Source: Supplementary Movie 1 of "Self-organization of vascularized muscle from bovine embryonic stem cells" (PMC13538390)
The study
The authors treat bovine embryonic stem cells with a stepwise, serum-free series of signalling factors, first towards presomitic mesoderm and then towards skeletal muscle, in flat (2D) and aggregate (3D) cultures, with cultured beef as the long-term aim. They then examine the cells obtained and their activity.

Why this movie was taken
It is part of the functional description of the 2D muscle culture, here on day 18. Cells are loaded with the calcium dye Fluo-8 (yellow, brighter when intracellular calcium rises). Left, Control: before treatment. Right, Curare: after 30 min in 10 µM curare, a blocker of acetylcholine receptors. The two recordings were made one after the other and are shown side by side. White outlines mark regions of interest chosen for measurement, three in each panel. Images were collected every 100 ms for 2 min on a widefield Thunder imager; the clock shows min:sec. No scale bar is visible.

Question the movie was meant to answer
How does the calcium signal in these cells behave over two minutes, and does it differ with curare?

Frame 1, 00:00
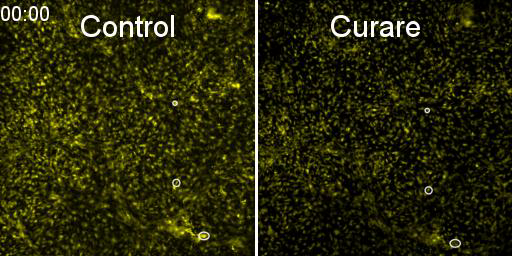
The culture is a dense, probably mixed layer of bovine stem-cell derivatives, in which muscle cells at different stages may lie among other cell types. In skeletal muscle generally, acetylcholine opens nicotinic receptors, and the depolarisation spreads along the membrane to Cav1.1, which triggers ryanodine receptors to release calcium from the sarcoplasmic reticulum. Calcium drives contraction until SERCA pumps it back. Curare competes with acetylcholine at the first step, so it should silence only activity that depends on these receptors, which here would need a source of acetylcholine in the dish or receptors active on their own. Calcium release that the cells start by themselves further downstream should survive.

At the start, most cells hold a modest Fluo-8 signal, seen as well over a thousand small round to elongated spots, with a few brighter clusters in the control, one beside the lowest outlined region. One frame cannot separate resting calcium from a transient, or cells rich in dye from active ones, and few spots can be recognised as long myotubes. The pattern of cells recurs under curare with a small shift, and the outlines shift with it, so this is the same field and most likely the same three cells. The layer is dimmer there, which could mean lower calcium, but dye loss or bleaching over 30 minutes would look the same. The test is therefore change over time.

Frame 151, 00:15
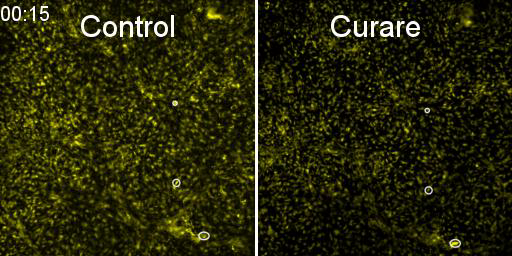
Individual cells are raising and lowering cytosolic calcium on their own schedules while most of the layer stays nearly steady. In the control, the cell in the lowest outline is bright for the first second and again at 7-8.6 s, falling sharply each time, so its signal at time zero was a calcium elevation and not just heavy dye loading. Two small spots beside it rise and fall with it and could be parts of the same cell or coupled neighbours. The other outlined cells work more slowly: the uppermost climbs from about 8 s to a peak near 12 s, and the middle one jumps at 13.6 s and starts a gradual fall. These separate timings argue against movement or a focus change across the field.

Under curare, the cell in the lowest outline is quiet until about 9 s and then fires a train of five brief spikes by 15 s, each falling by half in under a second. Curare has therefore not silenced every cell: if block is complete, this firing does not need nicotinic receptors. Repeated depolarisation of an excitable cell, probably immature muscle, would explain such spikes, although a neuron could also produce them. The uppermost and middle outlined cells stay flat.

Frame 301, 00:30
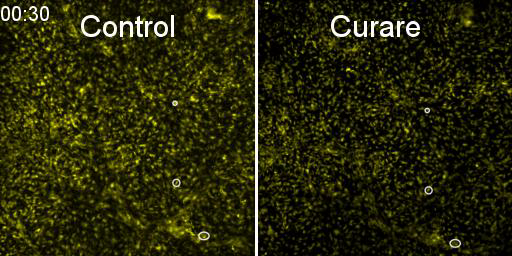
Fast and slow calcium elevations now run side by side in single cells. In the control, the cell in the lowest outline fires a long burst from about 15.4 to 19.6 s, then shorter ones at 23-25 s and 28 s, so its gaps are 5-8 s and it is repeating. Ripples on the long burst suggest several releases fused together. The uppermost outlined cell fades gradually after its peak, and the middle one decays from its 13.6 s jump to near its starting level by about 25 s. Outside the outlines, one bright patch dims while another cell brightens by 25 s and stays bright, with no wave passing between them.

Under curare, the lowest outlined cell ends its train shortly after 15 s and then stays quiet. A different cell, farther up the layer, rises steeply at about 18 s and holds its signal to 30 s. Its bright end leads and its thin extension follows about 4 s later, so calcium, or the process that releases it, spreads slowly along the cell. A plateau of this length suggests prolonged release or entry, or slow clearance, and not a twitch. The uppermost and middle outlined cells remain flat.

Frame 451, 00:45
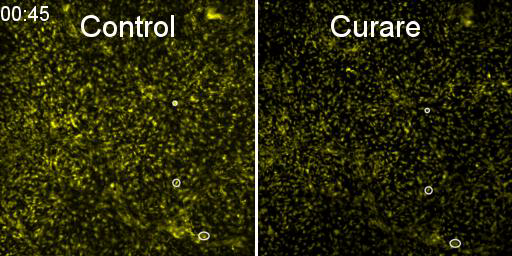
All three outlined control cells have now repeated their calcium elevations, each at its own pace, so they can clear calcium and release or admit it again. The cell in the lowest outline fires at about 31.6-34 s and again from 36.4 to 39 s. The uppermost outlined cell rises from about 37.5 s to a broad peak near 43 s, roughly 30 s after its first rise. The middle one jumps abruptly again at 38 s, about 24 s after its first jump, and decays over several seconds. An abrupt jump with a slow fall suggests sudden release followed by gradual removal. At least two cells elsewhere make slow elevations that peak between 41 and 44 s. Such different shapes probably reflect differences in excitability, store refilling or cell type.

Under curare, the uppermost and middle outlined cells remain without transients, and the lowest shows only weak rises near 32 and 38 s. The elongated cell higher in the layer still holds its signal, and another, nearer the edge, rises from about 42 s to a peak at 44-45 s. Activity is therefore sparser but not abolished, and some probably arises independently of acetylcholine receptors.

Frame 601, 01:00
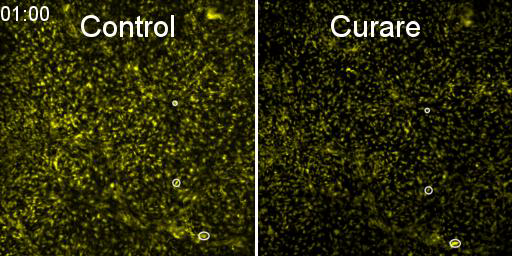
The fast cell in the lowest control outline speeds up, while its counterpart under curare fires again after a long silence. The control cell bursts at about 45.6-48, 51.4, 55 and 58.8 s, with gaps shortening to about 4 s. The curare cell gives one strong, brief spike at 54 s, about 43 s after its first train began, and is in the middle of a second train by 60 s. The full-size spikes show that its release machinery still works under the drug, but it fires less often. Acetylcholine receptors might then promote its firing without being essential; incomplete block or run-down between recordings could also explain this.

The middle outlined cell differs more sharply: in the control it steps up at 52, 55 and 59 s without returning to rest, as if releases come faster than the calcium is cleared, whereas under curare it shows no transient. The uppermost control cell fades from its 43 s peak, and its counterpart is flat. Another control cell rises by 52 s and stays high. Under curare, the elongated cell still holds its signal and the one near the edge is fading.

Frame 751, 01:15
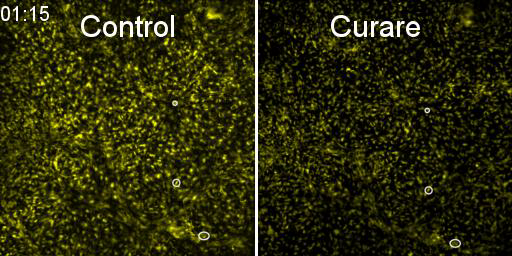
The outlined cell lowest in the curare recording is firing a train of spikes, not clearing one large calcium load slowly. Several peaks follow one another until about 62 s, another comes at 64 s and a single one at 70.6 s, and each isolated spike falls by half in less than a second. Calcium removal is therefore quick, and the prolonged glow comes from repeated release. A spot just beside it fires once at 61 s. The matching control cell gives a double burst at 69-71.4 s, about 10 s after its last, so for this stretch the two cells fire at similar intervals.

Slow changes continue elsewhere. In the control, the middle outlined cell gives a small further rise near 67 s and then declines, the uppermost keeps fading, and a thin process that began to brighten shortly before 60 s continues to do so; its shape would suit a myotube, but also another spindle-shaped cell. Many central control cells also begin a gradual shared brightening. Under curare, the elongated cell that had been high since about 20 s starts to fade after about 65 s, so it too can lower its calcium.

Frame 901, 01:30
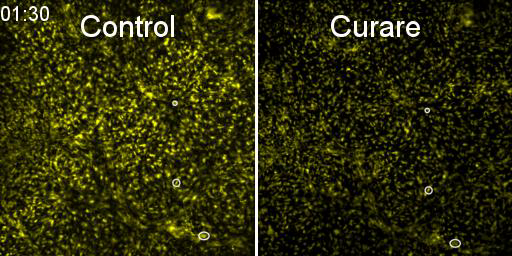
The layer in the control is now raising its signal slowly and together, while single fast cells keep firing in both recordings. Across the centre and far side of the control, the typical cell is about a third brighter by 90 s than early on, while a strip along one side stays flat. The rise tends to come later with distance from that strip. Position and sharpness of the cells hardly change, so a focus or tissue shift is less likely than a slow calcium rise shared by many cells, though dye behaviour or the exciting light could contribute.

The lowest outlined control cell fires at about 79-80 s and again from 88.6 s, keeping intervals near 10 s since 69 s. Its counterpart under curare is not silent: it spikes once at 80.6 s, 10 s after its last. The spot beside it spikes alone at 76, 83 and 86 s. The spot in the same place in the control fired in step with the outlined cell, so the two may be coupled cells that lose synchrony under the drug. A patch near the upper edge brightens briefly at 80 s, and the elongated cell fades along its whole length, its thin part slightly ahead.

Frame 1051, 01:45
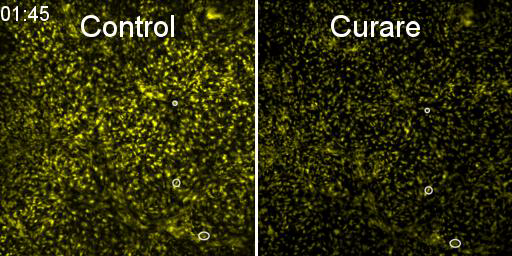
The outlined cell lowest in the curare recording fires another single brief spike at 92 s, about 11 s after the one at 80.6 s, with only a weak rise near 96 s after it. Since 64 s it has given isolated spikes at 10-12 s intervals, which argues against steady run-down within this recording. The matching control cell ends its burst at about 91 s and fires again at 99-101 s, so its pace is almost the same here. What differs is the burst: two or more spikes in most control bursts against one under curare. If receptor input matters for this cell, it may add spikes to each burst as well as bursts overall, though one cell recorded in a fixed order cannot prove it.

Beside the uppermost control outline, signal extends from a bright patch along a neighbouring elongated structure from about 97 s and is strong by 102 s, probably a slower, sustained calcium rise. Under curare, one cell rises abruptly at about 90 s and another at about 102 s, and both stay high. The outlined uppermost and middle cells show no new transient in either recording, apart from slow drifts, and the shared rise in the central control layer is levelling off.

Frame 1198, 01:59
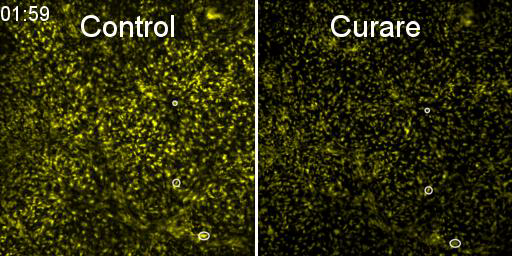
The fast control cell now accelerates, while its counterpart under curare ends a long pause with a burst. The control cell in the lowest outline fires at about 106, 109, 113, 115.4, 117.4 and again just before 120 s, with gaps down to 2-4 s, and its neighbouring spots still rise with it. The curare cell is quiet from 97 s, then fires several spikes at 115.6-118 s and is near rest by 119 s. The sharp fall shows that it clears each load quickly. Over two minutes the control cell gives about twenty bursts and the curare cell about seven.

Beside the uppermost control outline, the elongated structure loses its signal after about 107 s, so that slower rise is reversible too. Under curare, the long-lasting elongated cell is back near its starting level, about 100 s after it rose, and the cell that rose at 102 s is still high.

Fast and slow calcium activity is thus mostly out of step between cells. Under curare two of the three outlined cells give no transients and the third fires less, but other cells remain active. This fits a partial cholinergic drive, with run-down, dye loss, incomplete block and fixed recording order as alternatives.

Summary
This dense day-18 culture contains scattered cells that raise and clear cytosolic calcium on their own schedules, at very different speeds. In skeletal muscle generally, acetylcholine receptors depolarise the membrane, Cav1.1 and ryanodine receptors release stored calcium, and SERCA recovers it; the movie shows only the calcium.

In the control, all three outlined cells are active. The lowest fires about twenty bursts, each lasting from under a second to about 4 s, at intervals of 2-10 s, and two spots beside it fire in step. The middle one jumps abruptly at 13.6 and 38 s and steps up at 52-59 s, decaying slowly each time. The uppermost makes two broad elevations, peaking near 12 and 43 s. Under curare, the uppermost and middle cells show no transients, only slow drift. The lowest still fires: trains at 9-15 and 59-64 s, single spikes at 54, 70.6, 80.6 and 92 s, and a burst at 115.6-118 s. An elongated cell holds a plateau from about 20 to 65 s and is back to rest by the end. From about 45 s, much of the control layer brightens slowly, by about 40% at 105 s.

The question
The movie answers this for one pair of recordings. Calcium activity is mostly asynchronous and ranges from spikes that halve in under a second to elevations lasting tens of seconds. With curare it is sparser but persists: two of three outlined cells stop making transients, the third drops from about twenty bursts to seven, and abrupt rises elsewhere are several times fewer. The middle cell's jumps around 00:38 and 00:55, absent under curare, and the curare spikes at 01:10 and 01:20 show both sides. This fits a cholinergic drive that matters for some cells and is not required by others. In human sensorimotor organoids, curare abolished spontaneous muscle contractions (PMC8346474), but that measured movement at innervated sites. Here run-down, dye loss or incomplete block remain possible, because curare was always recorded second; a vehicle control and washout would decide.

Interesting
First, under curare the lowest outlined cell loses its partner. In the control a spot beside it fires in every burst without measurable delay; at the matching position under curare, a spot fires four times, at 61, 76, 83 and 86 s, largely independently. The two may share a motor input or an electrical junction, or be parts of one cell. Confidence is good for the timing, moderate that the spots are the same, low for the cause; curare washout and a gap-junction blocker would test it.

Second, fast spikes, jumps with slow decay and long plateaus coexist. They could reflect muscle stages, neurons or other cells, or different calcium sources. The study's 3D muscle aggregates contain cells stained for the neuronal marker TUJ1 beside muscle, so neurons are plausible in 2D too, but this movie does not show them. I am sure of the time courses, unsure of the cause. Staining the same field for myosin heavy chain and TUJ1, then blocking ryanodine receptors, IP3 receptors or calcium entry, would separate these.

Third, the slow brightening in the control covers hundreds of cells, spares a strip along one side and reaches half its height about 20 s later across the field. Position and sharpness barely change, so a slow, spreading calcium rise is plausible, but dye behaviour and light exposure are not excluded. Confidence is high for the pattern and low for the mechanism; a calcium-insensitive dye in the same cells would help.

